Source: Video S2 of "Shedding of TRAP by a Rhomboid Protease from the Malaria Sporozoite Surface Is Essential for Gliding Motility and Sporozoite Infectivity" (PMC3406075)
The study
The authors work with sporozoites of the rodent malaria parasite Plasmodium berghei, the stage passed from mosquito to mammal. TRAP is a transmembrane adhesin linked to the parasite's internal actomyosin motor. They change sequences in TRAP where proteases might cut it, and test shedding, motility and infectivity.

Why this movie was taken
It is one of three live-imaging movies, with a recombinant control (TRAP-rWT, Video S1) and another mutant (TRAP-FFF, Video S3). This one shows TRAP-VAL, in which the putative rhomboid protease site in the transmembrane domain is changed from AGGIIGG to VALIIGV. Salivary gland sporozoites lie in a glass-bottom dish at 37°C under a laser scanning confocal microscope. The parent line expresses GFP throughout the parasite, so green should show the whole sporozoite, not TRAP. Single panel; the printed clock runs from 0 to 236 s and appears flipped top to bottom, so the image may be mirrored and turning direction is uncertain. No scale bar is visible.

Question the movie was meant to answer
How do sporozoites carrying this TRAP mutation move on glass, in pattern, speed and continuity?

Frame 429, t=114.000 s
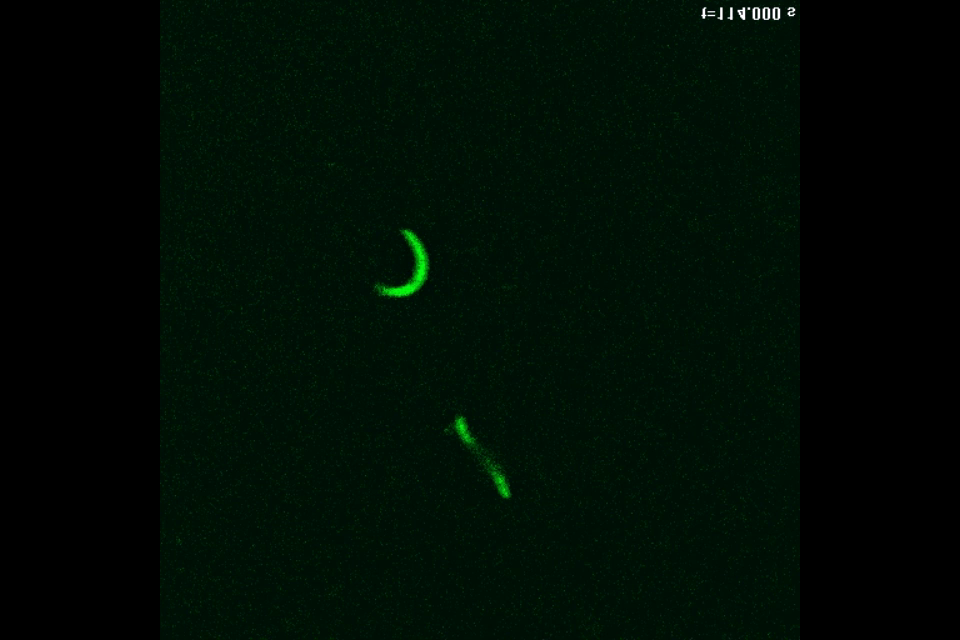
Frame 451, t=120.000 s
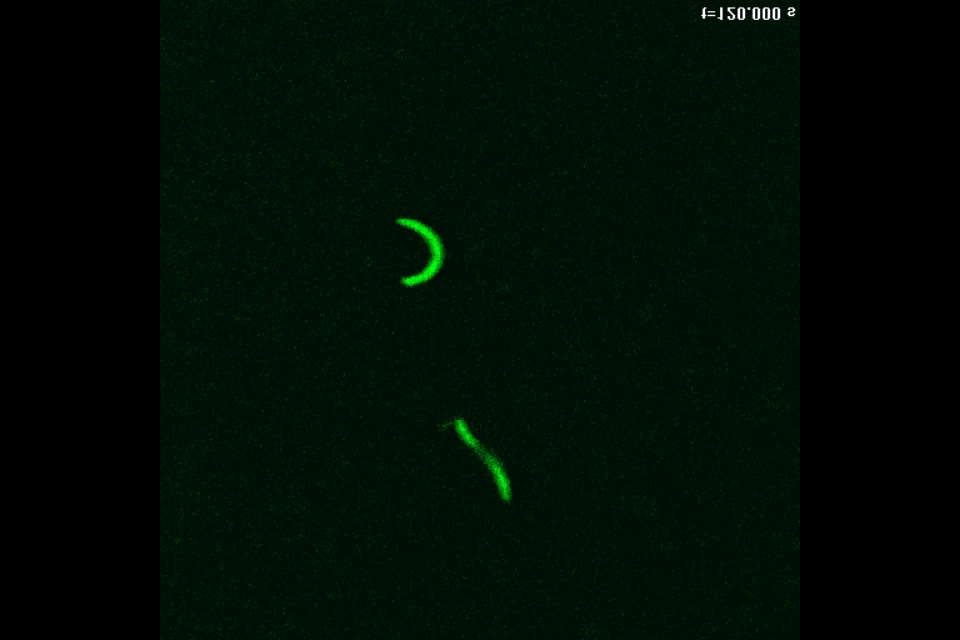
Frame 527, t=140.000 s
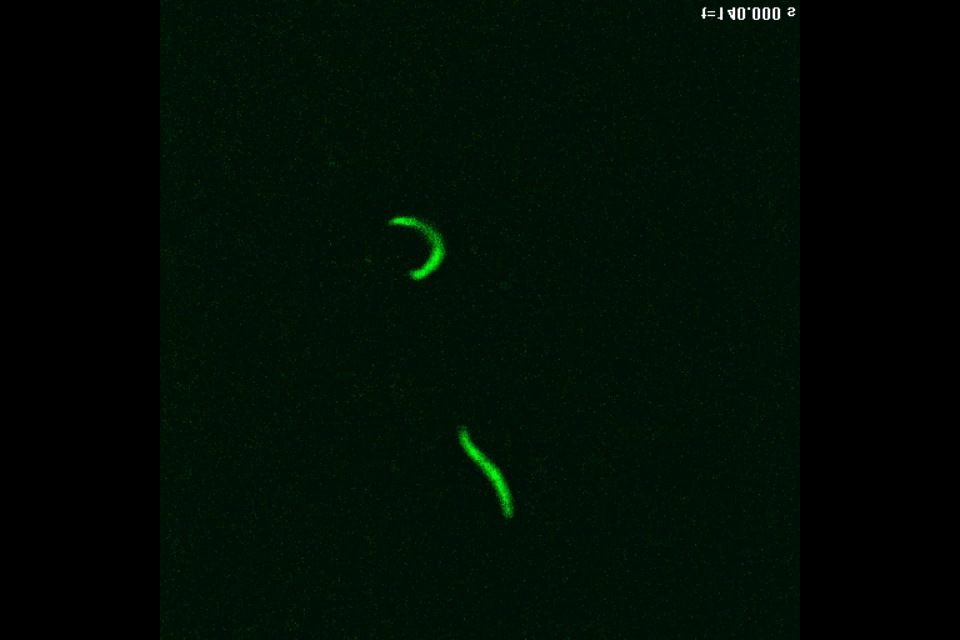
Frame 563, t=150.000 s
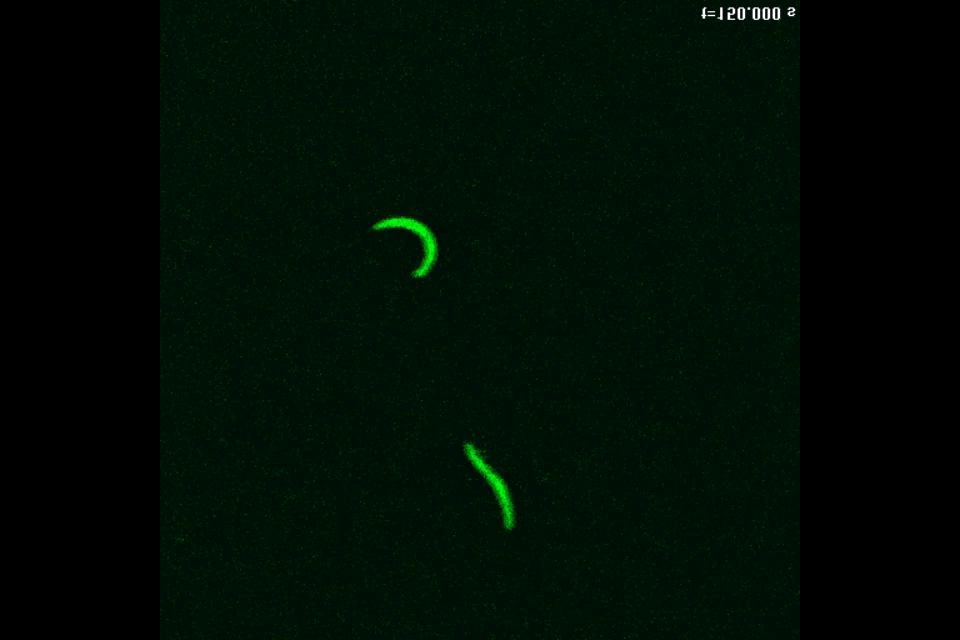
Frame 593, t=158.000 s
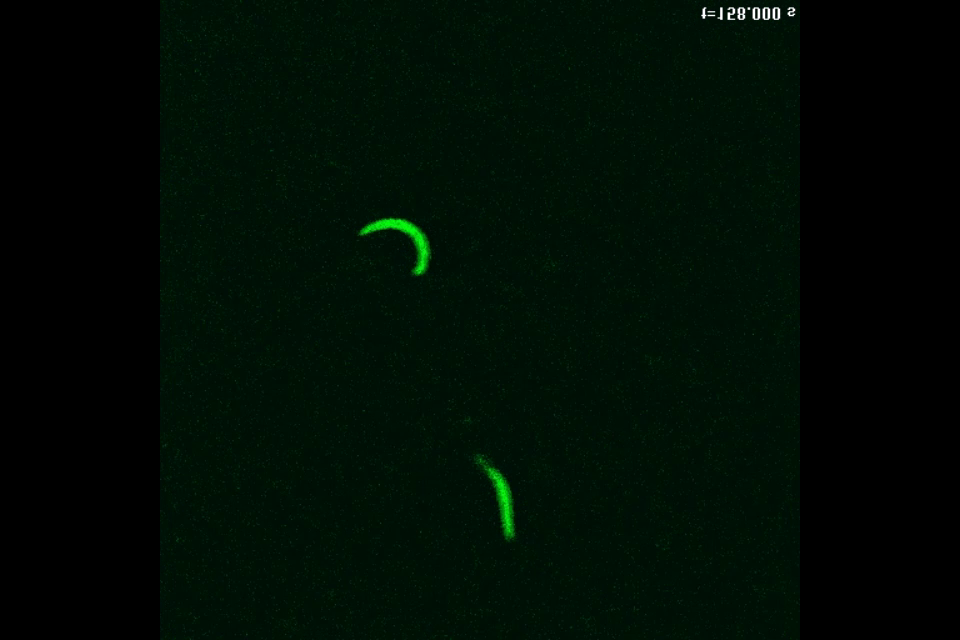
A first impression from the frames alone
An S-shaped sporozoite: the body shows an inflection that a flat rigid crescent cannot produce. Seen: the part nearer the neighbour bends one way and the far part bends the other, most clearly at about 128-148 s when almost the whole body is sharp. Geometry: a planar crescent with curvature of one sign projects to a crescent or a line at any tilt or roll, never to an S. The notes' idea that the cell is simply rolled could explain straightness but not the inflection. Inference: the pellicle is either intrinsically non-planar (a shallow helix seen from the side) or is being twisted or bent by end contacts gripping in different orientations. Either could explain why this cell slides nearly straight and slowly at 132-154 s instead of circling.

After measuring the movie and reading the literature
S-bend flips as one malaria parasite rolls
One malaria sporozoite that looks S-shaped really has an S-bend, and in this one cell the bend reverses between when its middle and when its ends go out of focus, as a slightly corkscrewed, rolling body would do, though this was not reproduced in the other cells and bending by sticky contacts is not excluded.

What cannot be tested here comes first: there are no z-stacks, no release of contacts and no second cell filmed through a full roll. The S-shape is shown; its cause is inferred.

Sporozoites are usually drawn as flat crescents. The first reader saw one TRAP-VAL cell take an S shape, which a flat crescent cannot project. The S is real. The movie holds 120 distinct images about 2 s apart. In the six images at 142-152 s the S term of the centreline is +3.4 to +5.0 pixels on a 100-pixel body. Simulated planar crescents stay below 0.83 pixels in 95% of poses. The faint appendage upset some fits, but the S outlasts it, and the cell is too still for slow scanning to be the cause.

In this one cell the S also reverses. When the ends are bright and the middle dim, presumably an arch, the S term is positive in 21 of 21 images. When the middle is bright and the ends dim, it is negative in 25 of 27. The correlation is 0.84, or 0.62 at the harshest threshold. A simulated helix of fixed hand rolling on glass gives this pattern and a planar body does not. The S at 232-236 s is the reversed form, not a repeat.

I read this as a crescent with torsion, rolling while poorly held (about 0.6). Bending by contacts is the main rival (about 0.35). These images make only five or six independent bouts.

Several results go against a simple fixed-hand reading. In near-flat poses brightness does not predict the sign, and the clearest S is near-flat. A slow control cell has a positive S although its ends are dimmer than its middle. A two-image S in FFF is negative at even brightness, and both FFF cells correlate negatively. One arched control cell agrees in sign with arched VAL. Flat cells hardly report roll, so I treat most of these as non-tests, but the reversal has not been reproduced.

An S in one control cell shows that the mutation is not required; frequency was not compared. Handedness is open: the clock is flipped and Fig. 3B is inverted relative to the movie.

The paper mentions bending, flexing and rear sticking, not S shapes or roll. Sporozoite chirality is already in print, and ookinetes have a measured corkscrew body. The main structural paper could not be opened. What is left as new is a 2D read-out of a known property, in one cell.

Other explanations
1. Bending or twisting imposed by contacts or motor, about 0.35, alone or combined with torsion. For: the paper reports mutants bending, flexing and stuck at the rear; LIMP-tagged sporozoites straighten when the rear fails to detach; the S at 138-156 s lies nearly flat with both ends visible; sign is inconsistent between the control, VAL and FFF examples. Against: the opposite S also appears when only the middle seems in contact, and arbitrary gripping does not predict 21 of 21 against 25 of 27.

2. Planar rigid crescent simply rolled, under 0.03. Against: simulated |c3| below 0.83 px in 95% and no coupling.

3. Blur, appendage merging or raster distortion, under 0.03. The appendage corrupted some fits but not the S.

4. Shape defect specific to the mutation, under 0.05. Against: S in 1 control cell. Frequency between strains was not compared.

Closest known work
Nearest opened: PMC12884444 states sporozoites are curved and 'also chiral', circle mainly counterclockwise and follow apparently right-handed helices in 3D. Same property; differs in that no S-shape or roll read-out appears in the passages read.
PMC4286792 (opened): P. berghei ookinetes have a left-handed corkscrew body by electron microscopy and matching paths; says sporozoite asymmetry likely underlies chiral motion. Differs: another stage and method.
PMC6669926 (opened): circling attributed to intrinsic curvature and chirality; no centreline torsion in the passages read.
PMC8033522 (opened): helical paths in gels, chiral architecture.
PMC5438254 (opened): straightening when the rear sticks; supports rival 1.
PMC8557484 (opened): waving and patch gliding; no S-shape in the passages read.
PMC3116815 (opened): no inflection found in the passages read.
PMC4116596, Kudryashev 2012 (tried, a check, not available): structural chirality of sporozoites; may already contain this.
What is left as new: only the 2D read-out, a projected S that reverses with roll, in one cell.

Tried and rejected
Planar-crescent null by simulation: rejected. A threshold that dropped dim halves and one that merged the appendage: replaced by four settings. Pooled statistics: control rho 0.11, other VAL cell 0.30, FFF 0.40; the FFF value is contaminated by static debris at (219,60) and the control one by crossing cells, so none is used as support. FFF per cell: -0.24 and -0.44, counter in sign, from cells that hardly arch. Automated control turning direction gave one usable step: not used. A check returned no output and was rerun as a check. Handedness: abandoned, viewing side unknown.

